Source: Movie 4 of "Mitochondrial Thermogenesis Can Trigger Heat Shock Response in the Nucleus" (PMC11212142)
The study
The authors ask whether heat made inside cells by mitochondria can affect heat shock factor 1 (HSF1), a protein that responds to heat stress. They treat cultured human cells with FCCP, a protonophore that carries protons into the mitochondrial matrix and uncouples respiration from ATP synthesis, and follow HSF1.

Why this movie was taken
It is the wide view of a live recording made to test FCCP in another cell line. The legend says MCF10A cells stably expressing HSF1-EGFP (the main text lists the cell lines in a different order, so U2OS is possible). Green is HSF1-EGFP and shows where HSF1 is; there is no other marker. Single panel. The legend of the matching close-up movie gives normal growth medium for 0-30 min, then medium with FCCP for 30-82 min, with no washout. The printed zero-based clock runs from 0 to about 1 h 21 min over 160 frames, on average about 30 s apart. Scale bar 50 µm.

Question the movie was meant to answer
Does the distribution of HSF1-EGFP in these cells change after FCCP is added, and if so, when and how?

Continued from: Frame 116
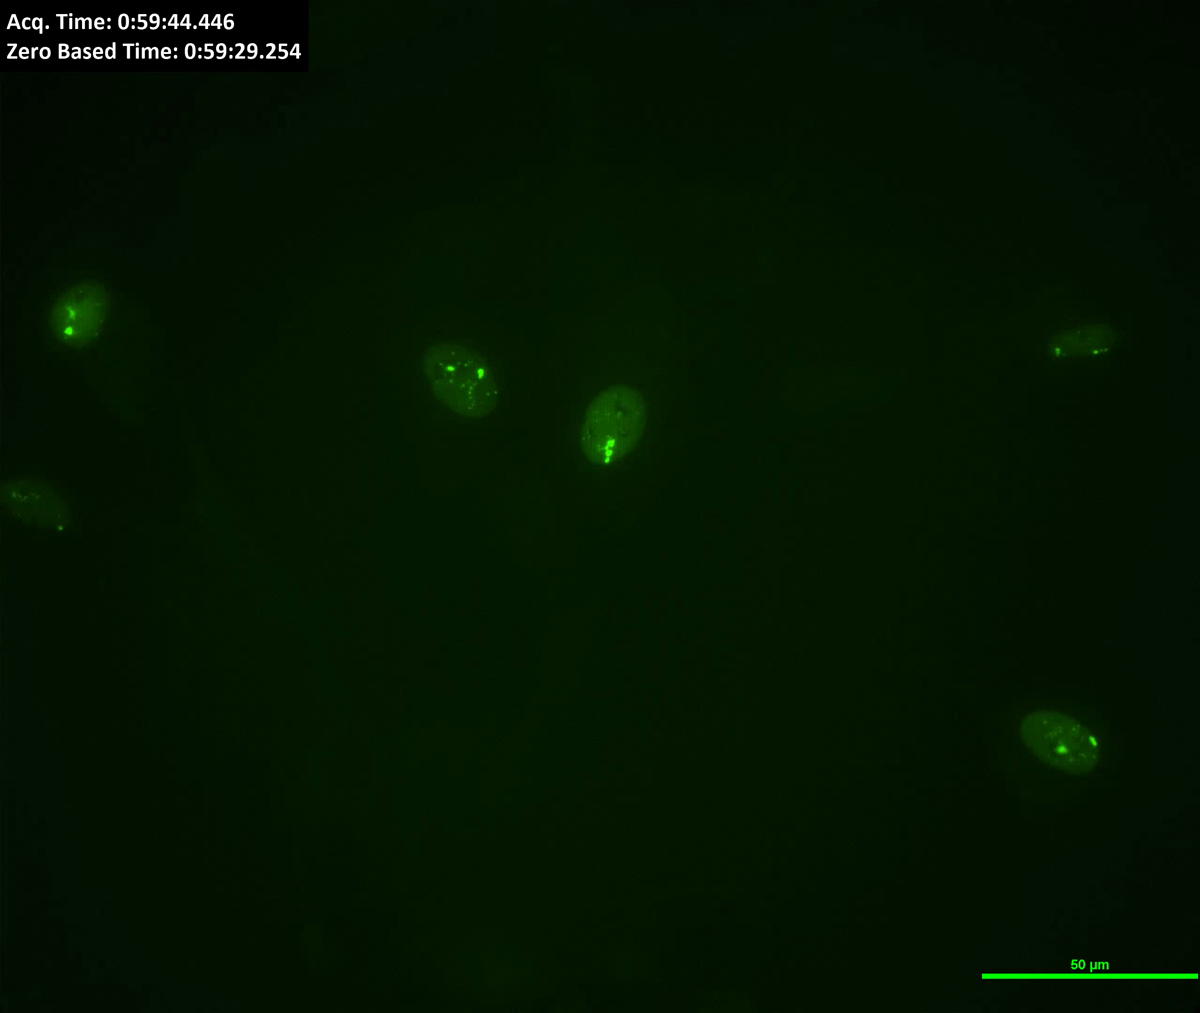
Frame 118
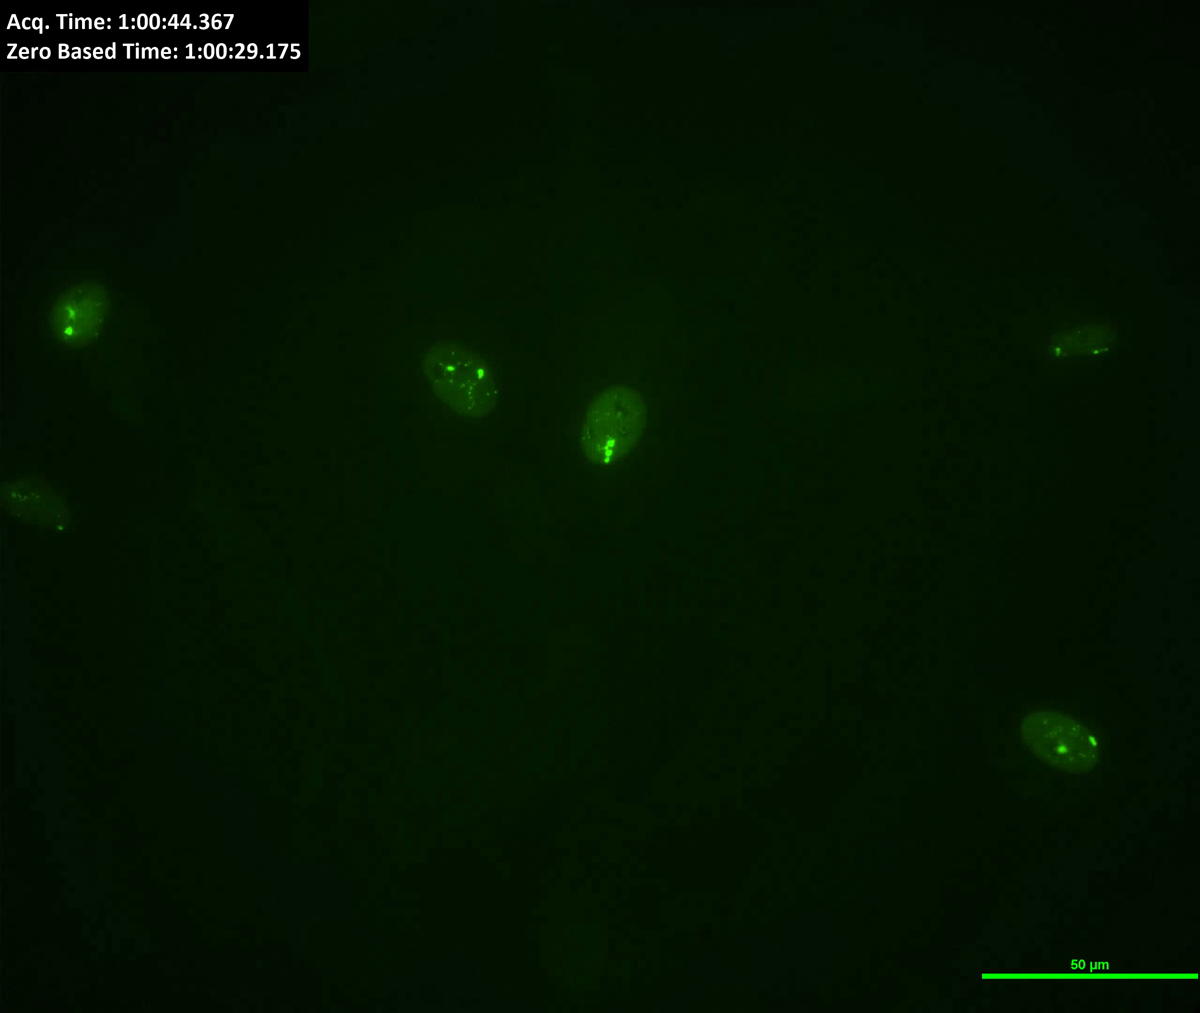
HSF1 stays in its clustered state, with little redistribution over this minute. All six nuclei keep their stress bodies at the same sites: the stacked cluster at one end of the brighter central nucleus, the pair and surrounding specks in its neighbour, and the fine row and rim focus in the dimmest left-hand nucleus. No focus visibly fuses, splits or dissolves. The amount of HSF1 held at these sites is close to steady in most nuclei, while the row in the dimmest one still gains about a tenth.

The nucleoplasm of the two dimmest nuclei looks slightly darker, but so do the spaces between cells, while the foci hold. This is most likely the recurring background flicker and not a fresh draw on the diffuse pool. Roughly 38 minutes after the presumed FCCP addition, HSF1 shows no sign of returning to its resting distribution, which fits a persisting stress but does not say whether heat, ATP loss or acidification maintains it.

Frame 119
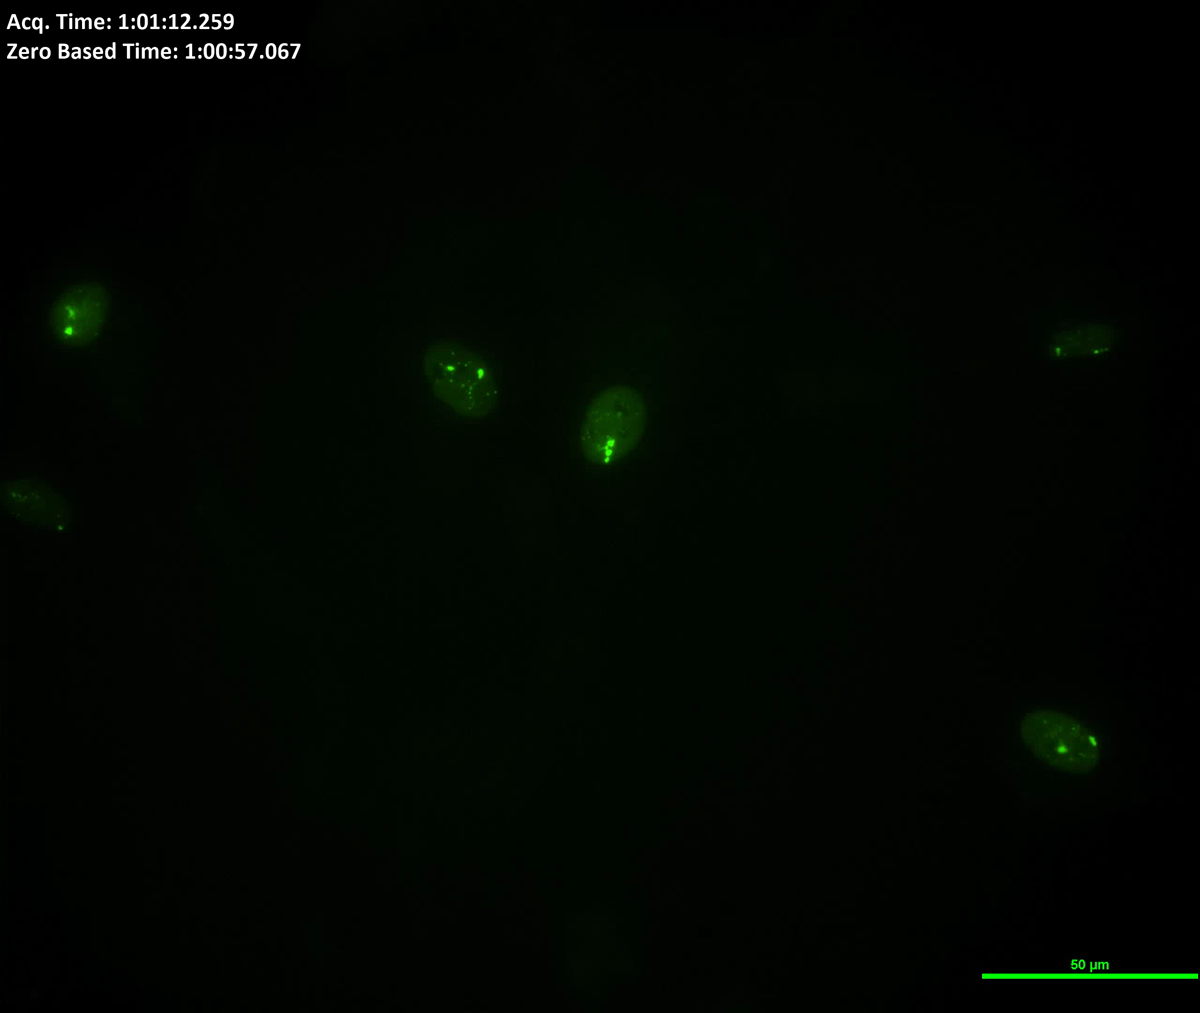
HSF1 did not visibly redistribute over these 28 seconds. All six nuclei keep their stress bodies at the same sites: the stacked cluster in the brighter central nucleus, the two large foci and surrounding specks in its neighbour, and the weaker foci in the dimmest left-hand nucleus. The amount of HSF1 held at these sites therefore stays close to steady, with no sign of recovery.

The nucleoplasm looks slightly darker and a few of the faintest specks are less distinct, as in the upper and dimmest left-hand nuclei. The space between cells darkened at the same moment, so this is the recurring background flicker and is not evidence that HSF1 is leaving minor sites or that the diffuse pool is being drawn down. The specks in the dimmer central nucleus keep their arrangement through the flicker, which supports reading them as real, stable HSF1 sites, probably on chromatin.

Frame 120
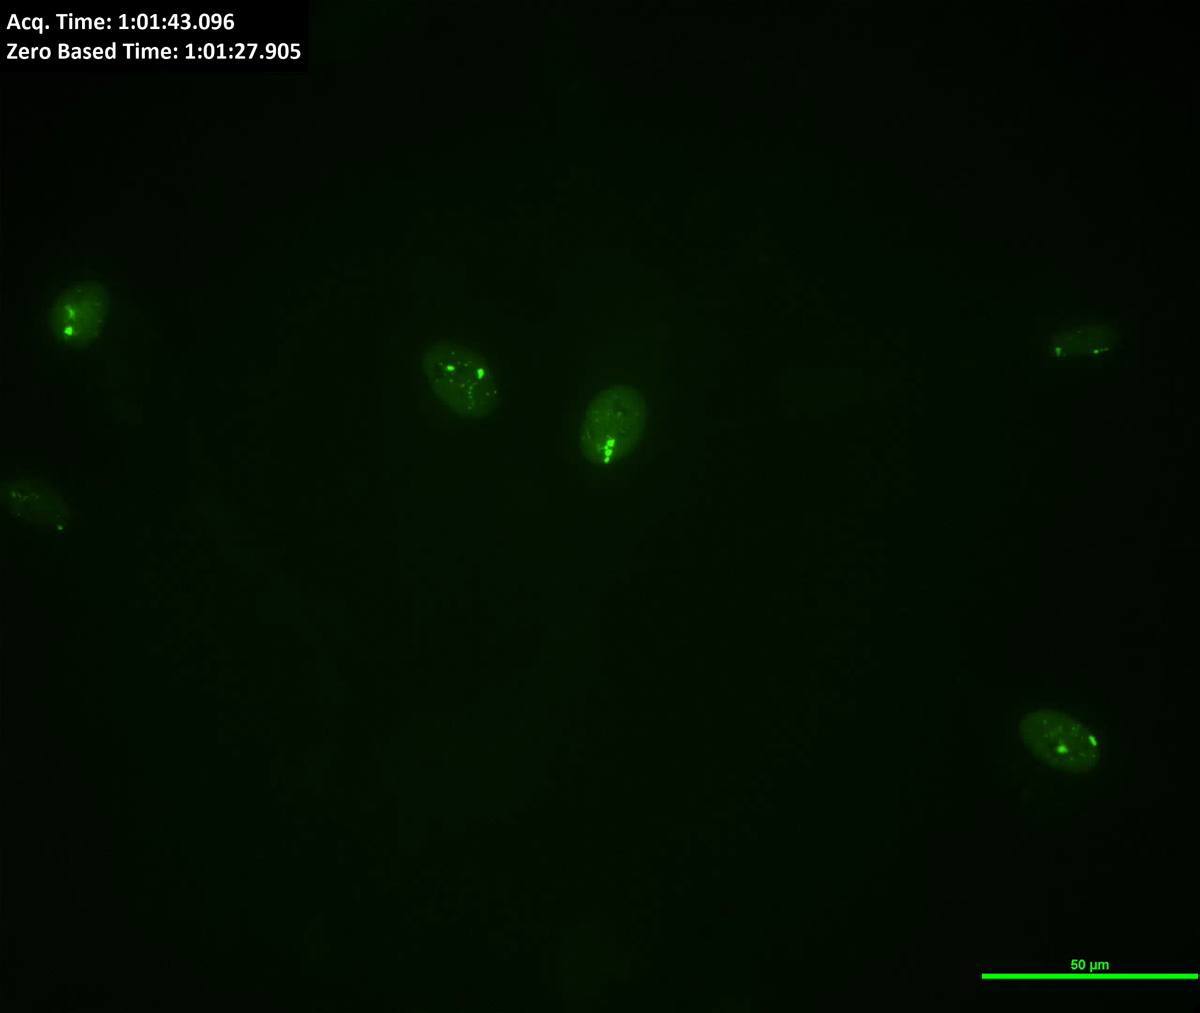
HSF1 did not visibly redistribute over these 31 seconds. All six nuclei keep their stress bodies at the same sites, including the stacked cluster in the brighter central nucleus, the two large foci and scattered specks in its neighbour, and the row and rim focus in the dimmest left-hand nucleus. The amount of HSF1 held there remains close to steady, and recovery has not begun.

The space between cells has brightened again, undoing part of the fall of the previous frame, and faint specks in the lowest and dimmest left-hand nuclei are a little easier to see. Their return at the same places supports the view that HSF1 never left those minor sites. Very faint, broad patches also show between the nuclei; they could be cytoplasm with weak autofluorescence or a trace of HSF1-EGFP, but they change with the background level and the nuclei lose nothing, so they are not evidence of nuclear export.

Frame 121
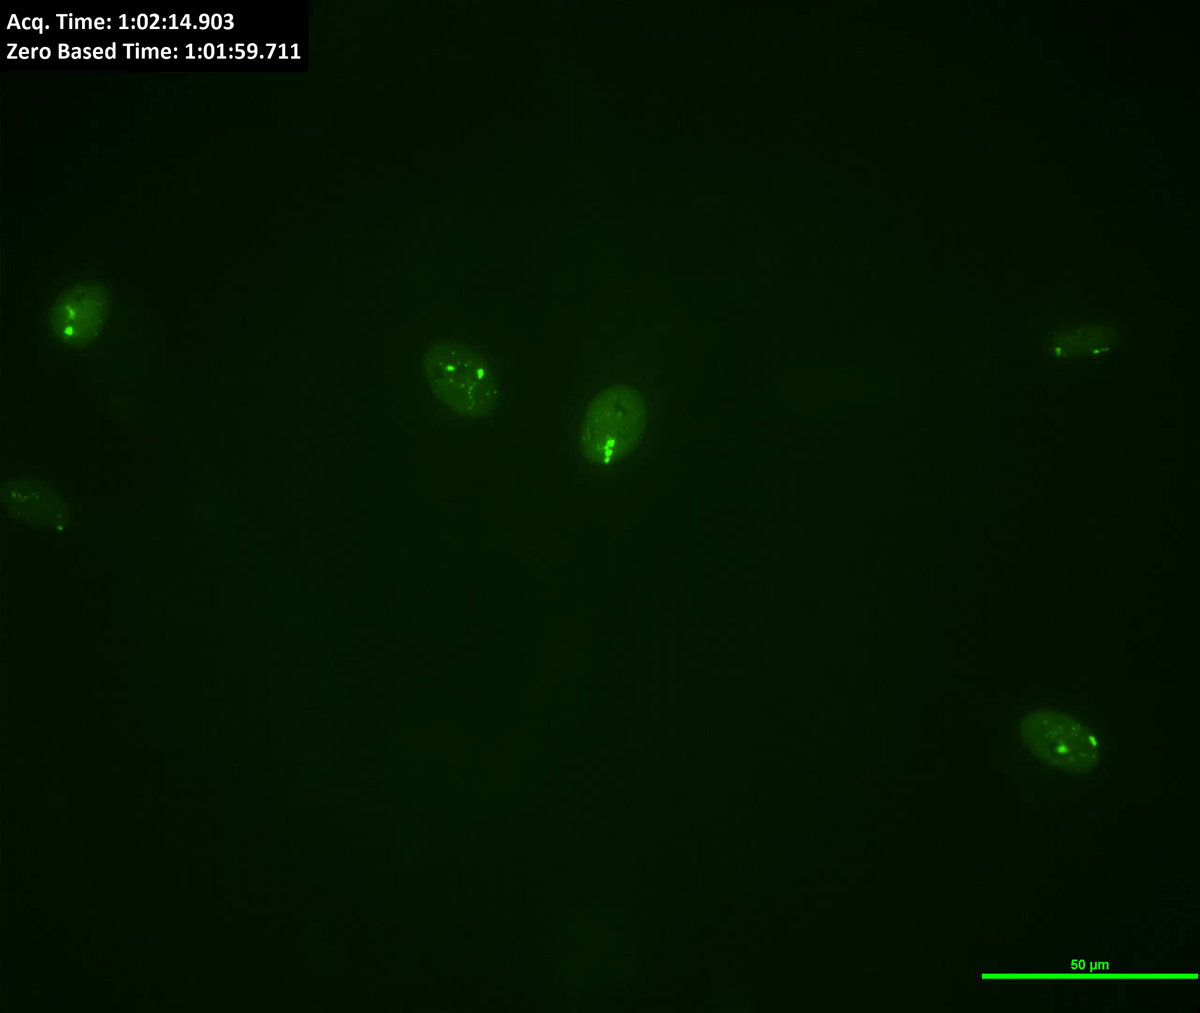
HSF1 did not visibly redistribute over these 32 seconds. All six nuclei keep their stress bodies at the same sites, from the stacked cluster in the brighter central nucleus to the scattered specks in its neighbour and the row and rim focus in the dimmest left-hand nucleus. The large foci hold about the same amount of HSF1, with no recovery about 39 minutes after the presumed FCCP addition. A diffuse pool also remains in the nucleoplasm, so HSF1 is still divided between the two, probably with exchange that this movie cannot measure.

The background has risen again, including between cells, and the nucleoplasm looks slightly brighter with it, so this is not HSF1 returning from foci, which have not weakened. The faint patches between nuclei have become less distinct and still give no evidence of nuclear export.

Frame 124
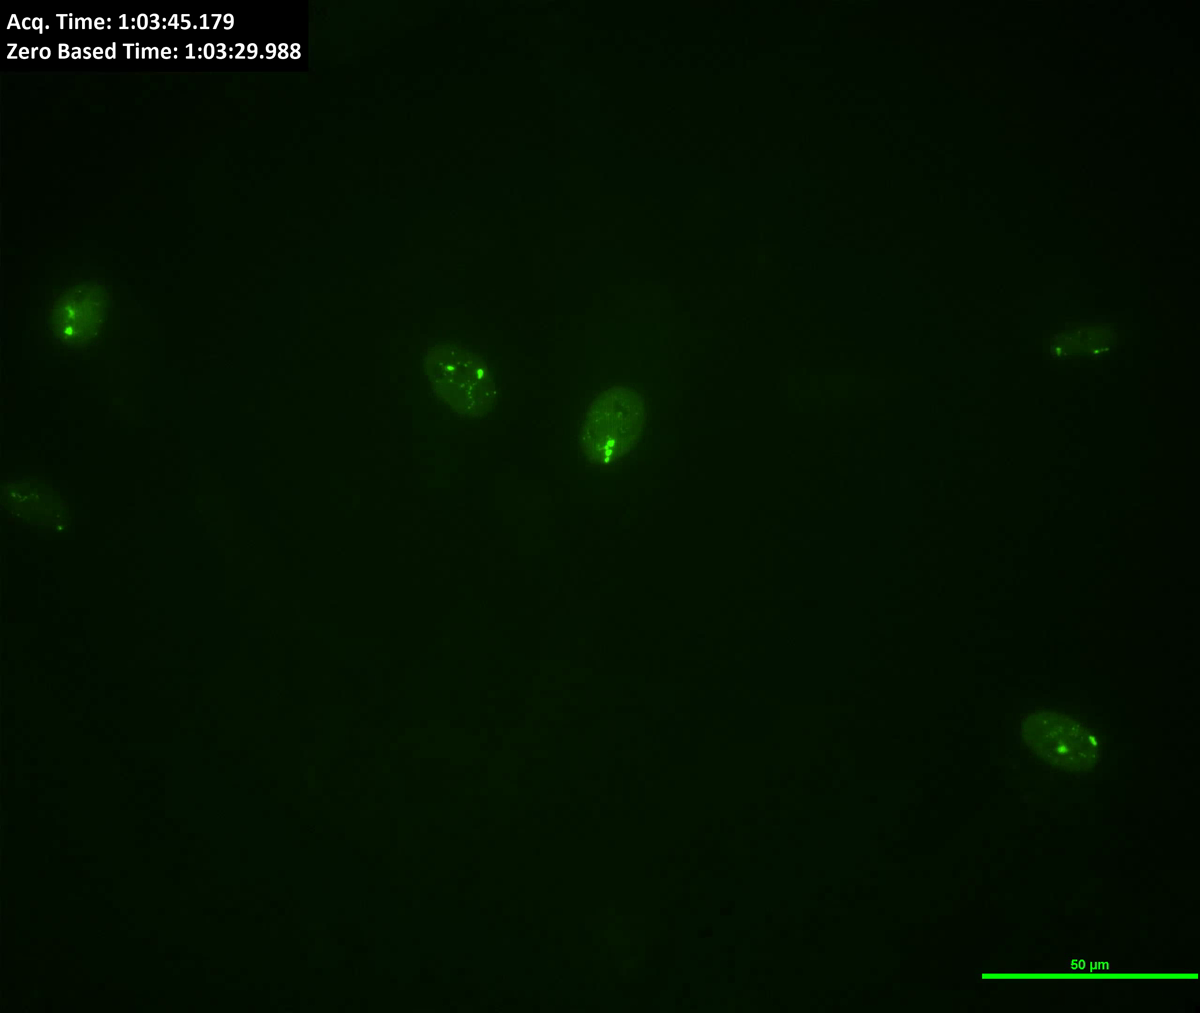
HSF1 did not visibly redistribute over these 90 seconds. All six nuclei keep their stress bodies at the same sites, including the stacked cluster in the brighter central nucleus, the two large foci and finer specks in its neighbour, and the row and rim focus in the dimmest left-hand nucleus. The amount of HSF1 held there is therefore close to steady about 41 minutes after the presumed FCCP addition, with no sign of recovery. This fits a stress that persists while the drug remains, though the movie cannot separate heat from ATP loss or acidification.

The row of specks in the dimmest nucleus reads as a short bent string beside the nucleolus. The specks have kept their positions while slowly brightening over the past several minutes, so neighbouring HSF1 sites are probably filling until their blurred images overlap, and not travelling together and fusing. The finer specks in the dimmer central nucleus keep their arrangement. The background has darkened across the field, so the slightly darker nucleoplasm in the dimmest nuclei gives no evidence of fresh recruitment.

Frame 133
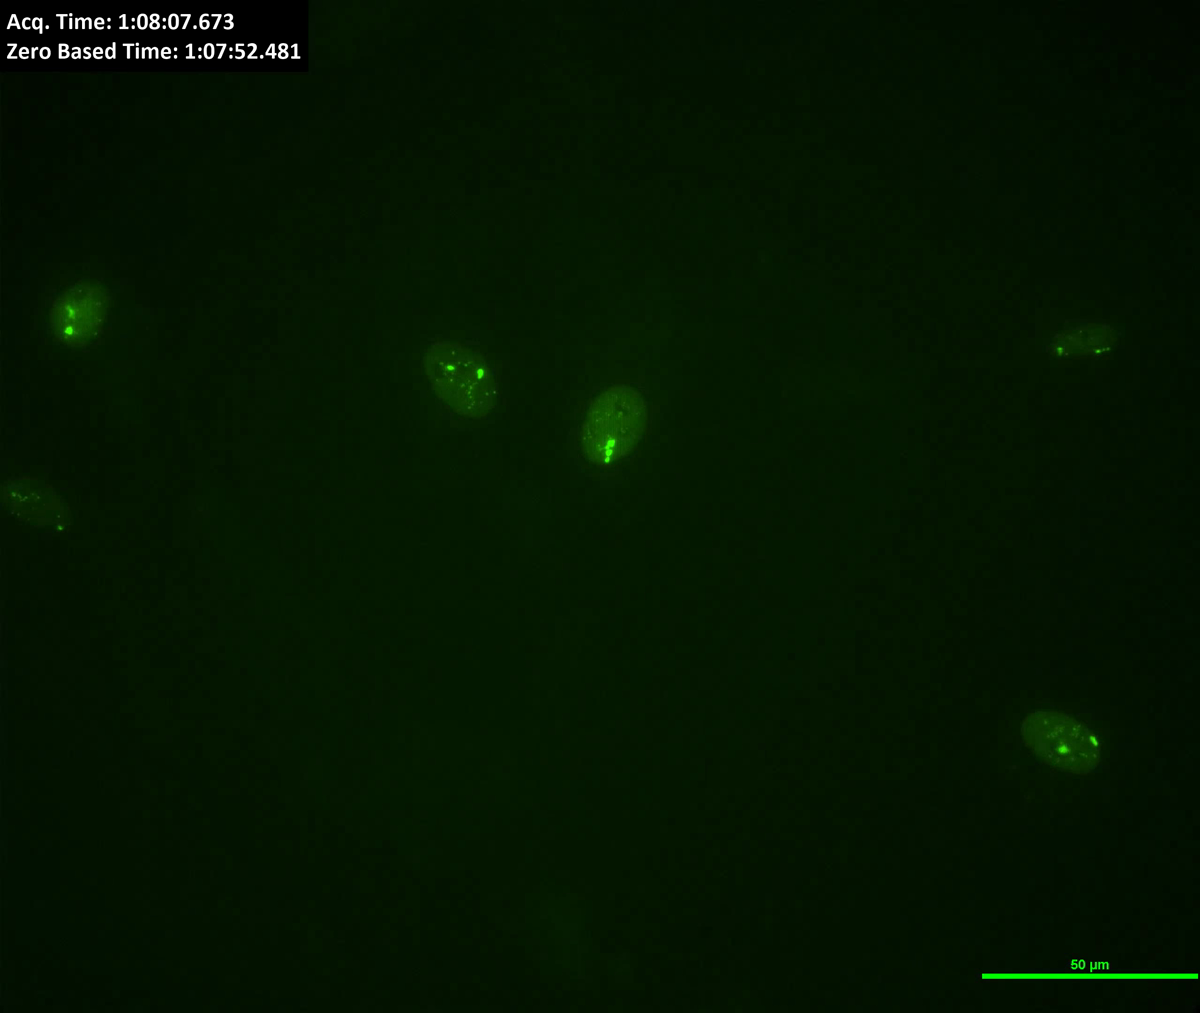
HSF1 is still accumulating in the dimmest cell while most nuclei hold near steady. All six keep their stress bodies at the same sites: the stacked cluster in the brighter central nucleus, the two large foci in its neighbour, and the weaker foci in the narrow right-hand nucleus. Over these four and a half minutes the rim focus and the row beside the nucleolus in the dimmest left-hand nucleus each gain close to 30%, and a few more specks become clear along its edge. The lowest and narrow right-hand nuclei gain about a tenth, and the other three only a few percent. About 45 minutes after the presumed FCCP addition no focus dissolves, so the stress probably continues.

The row in the dimmest nucleus still reads as a bent string in the same place, now thicker, which fits neighbouring fixed sites filling and not specks moving together. The nucleoplasm looks slightly brighter in places, but so does the space between cells, so this is not evidence of HSF1 leaving the foci.

